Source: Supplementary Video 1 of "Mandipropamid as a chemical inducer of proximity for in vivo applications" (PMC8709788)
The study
The authors test whether the agrochemical mandipropamid (Mandi) can be used in animal cells to control the interaction of two plant-derived protein domains: PYRMandi, a sixfold mutant of the plant hormone receptor PYR1, and its partner ABI. Each domain is fused to a fluorescent protein.

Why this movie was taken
It is part of the basic characterisation, in which different Mandi doses are compared. A COS-7 cell transiently expresses TOM20–mCherry–PYRMandi, anchored to the outer mitochondrial membrane, and eGFP–ABI, made as a cytosolic protein. Mandi is added at t = 0 s to a final concentration of 100 nM. Single panel, epifluorescence time-lapse; green is taken to be eGFP–ABI, and no mCherry channel is seen in the frames checked. The printed clock runs from 0 to 58 s over 30 frames, so about 2 s apart. Images were background subtracted, flat-fielded and smoothed with a two-frame running average. Scale bar 10 µm (seen in the first frame).

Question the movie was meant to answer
Does the distribution of eGFP–ABI in the cell change after Mandi is added and, if so, where and how quickly?

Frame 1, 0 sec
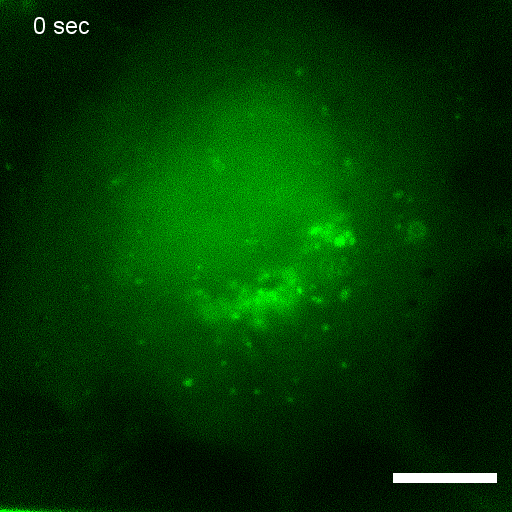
This COS-7 cell carries two halves of a plant hormone switch. TOM20 anchors PYRMandi to the outer mitochondrial membrane, facing the cytosol, while eGFP–ABI is made as a soluble protein. In plants, abscisic acid binding closes a gate over the PYR1 pocket and creates a surface on which ABI-type phosphatases dock. PYRMandi's pocket is mutated to accept mandipropamid instead, and animal cells should have no native version of this pathway. The experiment asks whether 100 nM Mandi can enter the cell, occupy PYRMandi and make mitochondria capture passing eGFP–ABI. Because a soluble protein crosses a cell within seconds, drug entry and binding may set the pace.

At time zero most eGFP–ABI appears unbound: it forms a smooth haze that outlines no mitochondrial network. The haze is strongest over the cell centre, probably where the cell is thickest and over the nucleus, since epifluorescence sums signal through depth. Bright clumps beside this region, scattered puncta and a small ring already stand out. They could be lysosomal or autofluorescent material, eGFP–ABI aggregates or, less likely, clustered mitochondria with some pre-bound ABI; without the mCherry channel I cannot tell. They are therefore the baseline against which any new mitochondrial signal must be judged.

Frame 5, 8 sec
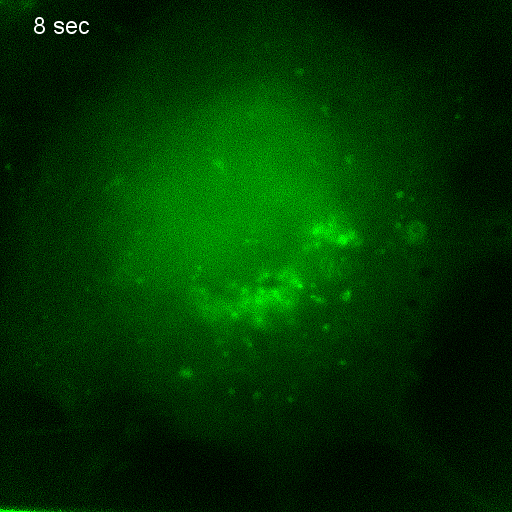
EGFP–ABI is still mostly free in the cytosol, but the mitochondria have probably just begun to capture it. A very faint, thread-like texture is now present in the outer cytoplasm, at the limit of what the eye can pick out of the haze; it was absent at 4 s and arises between about 6 and 8 s. The haze around the cell's edge has also lost about 6% relative to the haze over the centre. Bleaching should dim both alike, so the free pool in the thin cytoplasm may already be falling.

The short lag points to the steps before docking, because soluble eGFP–ABI should meet mitochondria within seconds. Mandi probably still has to mix through the medium, cross the plasma membrane and fill enough PYRMandi pockets. Averaging two frames blurs the onset by about 2 s.

The bright puncta and the ring persist, and one punctum in the outer cytoplasm has shifted by about 0.9 µm, most of it in the first 2 s. A quick hop like this fits a small organelle jostled or carried along the cytoskeleton, though an aggregate could move this far too.

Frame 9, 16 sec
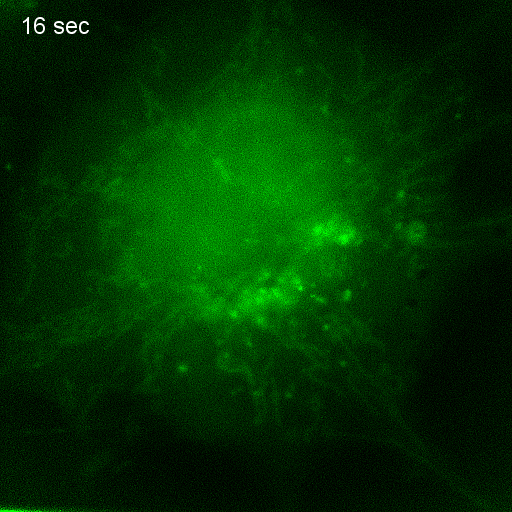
The mitochondria are now plainly capturing eGFP–ABI: the threads that were only a trace at 8 s stand out about three to four times more strongly and radiate from the cell centre toward the edge. Their shape and spread fit the mitochondrial network, though there is no mCherry channel to confirm it. They can be followed by eye from about 10–12 s and are clear by 14–16 s, so Mandi has probably entered and filled enough PYRMandi for ABI to dock. A focus shift is unlikely, since the old puncta and ring stay about as sharp.

Threads appear on all sides of the cell within about 2 s of one another, as expected if Mandi spreads faster than complexes build up. They show best in the thin outer cytoplasm, where the haze between them has dimmed, consistent with depletion of free eGFP–ABI. Over the centre, one spot has extended into a short rod and a few very faint streaks emerge, probably mitochondria above or below the nucleus, but much haze remains. The clumps have not brightened, which favours pre-existing material over mitochondria.

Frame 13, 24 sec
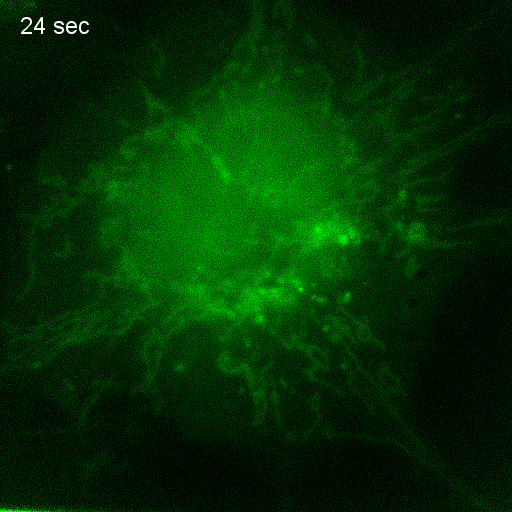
The mitochondria keep accumulating eGFP–ABI, and the faint threads of 16 s are now distinct, branching and looping tubules all around the cell. They brighten steadily along their length, mostly in place, so existing organelles are being coated rather than growing outward. Some tubules show paired edges with a dimmer interior, as expected for a protein held on the outer membrane, although two adjacent tubules could look the same.

The cytosol between them has darkened as they brightened, which supports transfer from the free pool; bleaching alone would not brighten the tubules. Mandi is therefore probably still filling PYRMandi, with docking close behind.

A smooth haze persists over the centre, now bordered by mitochondria. It probably includes nuclear eGFP–ABI, which would have to exit through nuclear pores before capture, plus remaining cytosolic protein. Mitochondria crossing the centre gain eGFP–ABI alongside the outer network: from about 20 s the rod belongs to a beaded strand lying in a groove between two hazy lobes, perhaps a nuclear cleft. Tubules also emerge more plainly from the lower clump, so mitochondria probably contribute to it alongside pre-existing material.

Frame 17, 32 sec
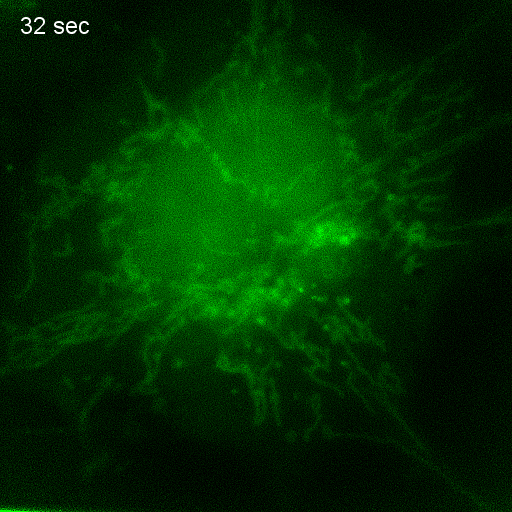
The mitochondria are still drawing in eGFP–ABI, but this interval refines a pattern already laid down by 24 s. The tubules hold their positions and stand out about a fifth more strongly from the haze beside them, while that haze thins only a little further. The added contrast is therefore mostly new protein on the mitochondria, drawn from a shrinking free pool, rather than a darker background alone.

The mitochondria crossing the cell centre gain at about the same pace as the outer network. The beaded strand along the groove between the two hazy lobes is clearer, with a branch rising over one lobe, and the fine threads over the lobes sharpen. These organelles probably lie above, below or in a fold of the nucleus, where its signal had masked them.

The lobes dim only modestly and remain the largest smooth reservoir. That fits nuclear eGFP–ABI leaving slowly: with a typical ABI fragment, the fusion would be roughly 60 kDa, at or above the soft 40–60 kDa limit often cited for easy passive pore transit (PMC9437005). Out-of-focus mitochondria could also contribute. The lower clump resolves further into tubules, supporting a mitochondrial contribution there.

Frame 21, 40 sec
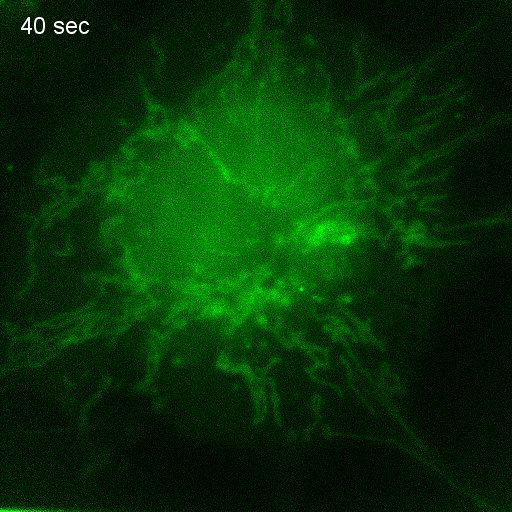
Capture of eGFP–ABI is slowing toward a plateau: the mitochondria gain only a little more contrast than at 32 s, with no new region of the network appearing. The haze between the outer tubules is already thin and darkens only slightly, so little free eGFP–ABI probably remains there to bind. Filling of the available PYRMandi sites could also slow capture, and brightness alone cannot separate the two.

The strand between the hazy lobes now looks more continuous than beaded, and fine threads over the lobes are a little clearer. More even coating would explain this, but so would a small shift of the mitochondrion. Elsewhere, tubules bend or shift only slightly, so the network keeps its overall shape as it is coated.

The lobes stay hazy and dim very little, much as expected if nuclear eGFP–ABI leaks out slowly. Any further capture may therefore depend increasingly on nuclear exit rather than on Mandi arrival.

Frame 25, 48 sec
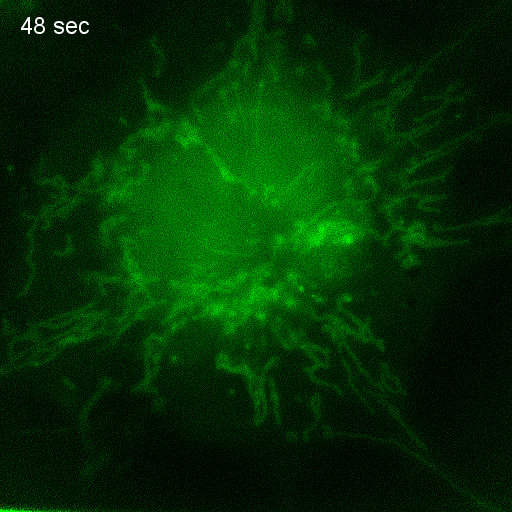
The mitochondria hold the eGFP–ABI they have captured and are still adding a little, so the system is close to its plateau but not quite level. The outer tubules gain roughly another tenth in contrast since 40 s, too little to notice easily by eye, while the thin haze between them hardly changes. Continued retention fits Mandi keeping PYRMandi and ABI together, but a steady coat does not mean each complex is permanent: ABI that lets go could rebind nearby without any visible change.

The hazy lobes dim little over these 8 s. If they are largely nuclear protein, as suspected, export is slow compared with the main cytosolic capture seen between about 10 and 30 s. A trickle leaving the nucleus could feed this small late gain, as could the last free cytosolic protein; bleaching makes its exact size uncertain.

Curved threads are now easier to follow along the edge of the brightest clump, so mitochondria probably run beside or over it too. Elsewhere tubules flex and a few small fragments shift slightly, consistent with ordinary mitochondrial motility, while the network keeps its overall layout.

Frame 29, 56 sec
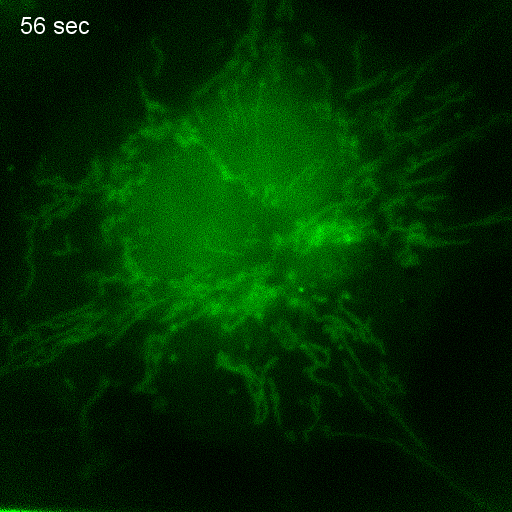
The mitochondria keep their eGFP–ABI coat, and the system remains on its plateau. The outer tubules hold nearly the same contrast as at 48 s and no new part of the network appears, so capture and release are probably close to balanced, with little free cytosolic protein left to bind.

The hazy lobes persist and dim only slightly. If they are mainly nuclear, nuclear exit takes longer than this movie, whereas most visible cytosolic capture took about 20–30 s after the first threads appeared. Slight dimming without a matching gain on mitochondria could equally be bleaching.

The coated organelles are still moving: a small isolated mitochondrion in the outer cytoplasm changes from a hook to a more branched outline, and tubules beside the brightest clump rearrange into small curves and loops. Such local flexing suggests that the ABI coat has not visibly immobilised the network within this minute.

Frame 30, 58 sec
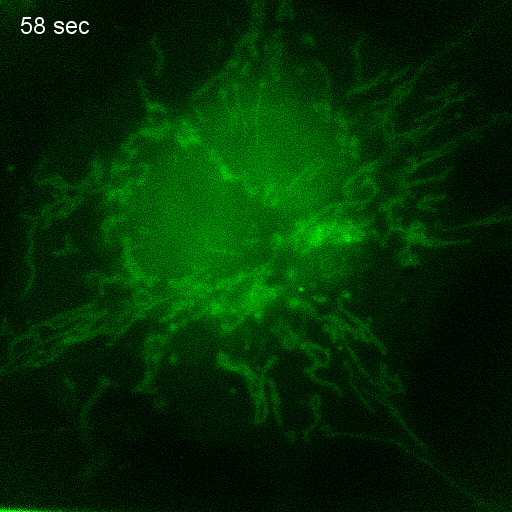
The mitochondria still hold their eGFP–ABI coat, and nothing measurable changes in these last 2 s: tubules, central strand and hazy lobes keep their brightness and layout. Because each image averages two frames, neighbouring images share data, so this stillness adds little to the near-plateau already seen from about 40 s.

The movie therefore ends with eGFP–ABI moved from a diffuse pool to a mitochondria-like network. The first trace appeared 6–8 s after Mandi was added and was plain to the eye by 10–12 s; about half the final contrast was reached by 18–20 s and 85–90% by 40 s. That timing fits quick Mandi entry and PYRMandi filling, with docking close behind, though the frames show only the final step.

The lobes remain the main unrecruited pool, probably nuclear protein held back by slow export. This single cell has no untreated control or visible mCherry, and without washout the movie cannot show how long each complex lasts or whether capture reverses.

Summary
Mandi should act as a molecular glue: once it fills PYRMandi's pocket on the mitochondrial surface, that domain can dock cytosolic eGFP–ABI. In this COS-7 cell, eGFP–ABI began as a smooth haze, with clumps and puncta already present, and was still largely diffuse at 8 s, when the first trace of threads had just arisen. Threads could be followed by eye at 10–12 s and were clear by 16 s on all sides of the cell. By 24 s they formed branching, looping tubules, including a strand across the cell centre, and by 32 s the haze between them had thinned markedly. Brightening tubules beside a darkening cytosol indicate transfer from the free pool, which bleaching alone cannot produce. Contrast reached about half its final value by 18–20 s and 85–90% by 40 s, then crept up slightly and levelled off, probably because little free cytosolic protein remained, although filled sites could also limit capture. The lag probably reflects mixing, Mandi entry and pocket filling, since a soluble protein should reach nearby mitochondria within seconds. Two hazy lobes, probably nuclear, kept much of their signal throughout.

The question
Yes: eGFP–ABI moves from a diffuse pool onto a network shaped like mitochondria. The 0 s frame shows the haze, 16 s the first clear threads, 32 s a well-coated network, and 48 and 58 s a near-plateau. Recruitment starts about 6–8 s after Mandi, is obvious by 10–12 s and is mostly complete by about 40 s, with about 2 s of blur from the two-frame average. The movie answers clearly that redistribution occurs and how quickly. It answers where only partly, because it has no mCherry channel; in the paper's companion 10 nM movie, however, eGFP–ABI comes to follow TOM20–mCherry–PYRMandi closely, which supports mitochondria. That cell took longer to reach half its rise, about 30 s, as expected if Mandi supply and pocket filling set the pace, but one cell per dose cannot establish this. With no vehicle or PYRMandi-lacking control, this movie cannot prove that Mandi is the cause, nor show reversal.

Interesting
1. The two hazy lobes outlast the cytosolic haze. They may be a lobed nucleus, or two nuclei, releasing eGFP–ABI slowly through nuclear pores. In the companion 10 nM movie, a central haze with nucleolus-like dark spots loses only about 16% of its signal in 4 min while the cytosol empties much further, which makes a nuclear pool and slow export likely here too. A DNA stain, confocal sections and an ABI fusion carrying a nuclear export signal would test this.

2. A bright punctum below the cell centre drifts inward by about 2.6 µm and fades to about half its contrast by 30 s, then stays steady while it keeps drifting. Bleaching alone is a poor explanation, because the fading stops and several other puncta lose a fifth or less. It could be a transported organelle leaving focus, or an eGFP–ABI aggregate losing protein to mitochondria. The drift is visible; the cause of the fading is uncertain. A lysosomal dye, untransfected cells and a vehicle control would help separate these.

3. Coated tubules still flex and rearrange at 48–58 s, so dense recruitment does not visibly freeze the network. I am confident about continued movement, but not that it is unaffected. Tracking mCherry-marked mitochondria before and after Mandi, for longer, would test this.

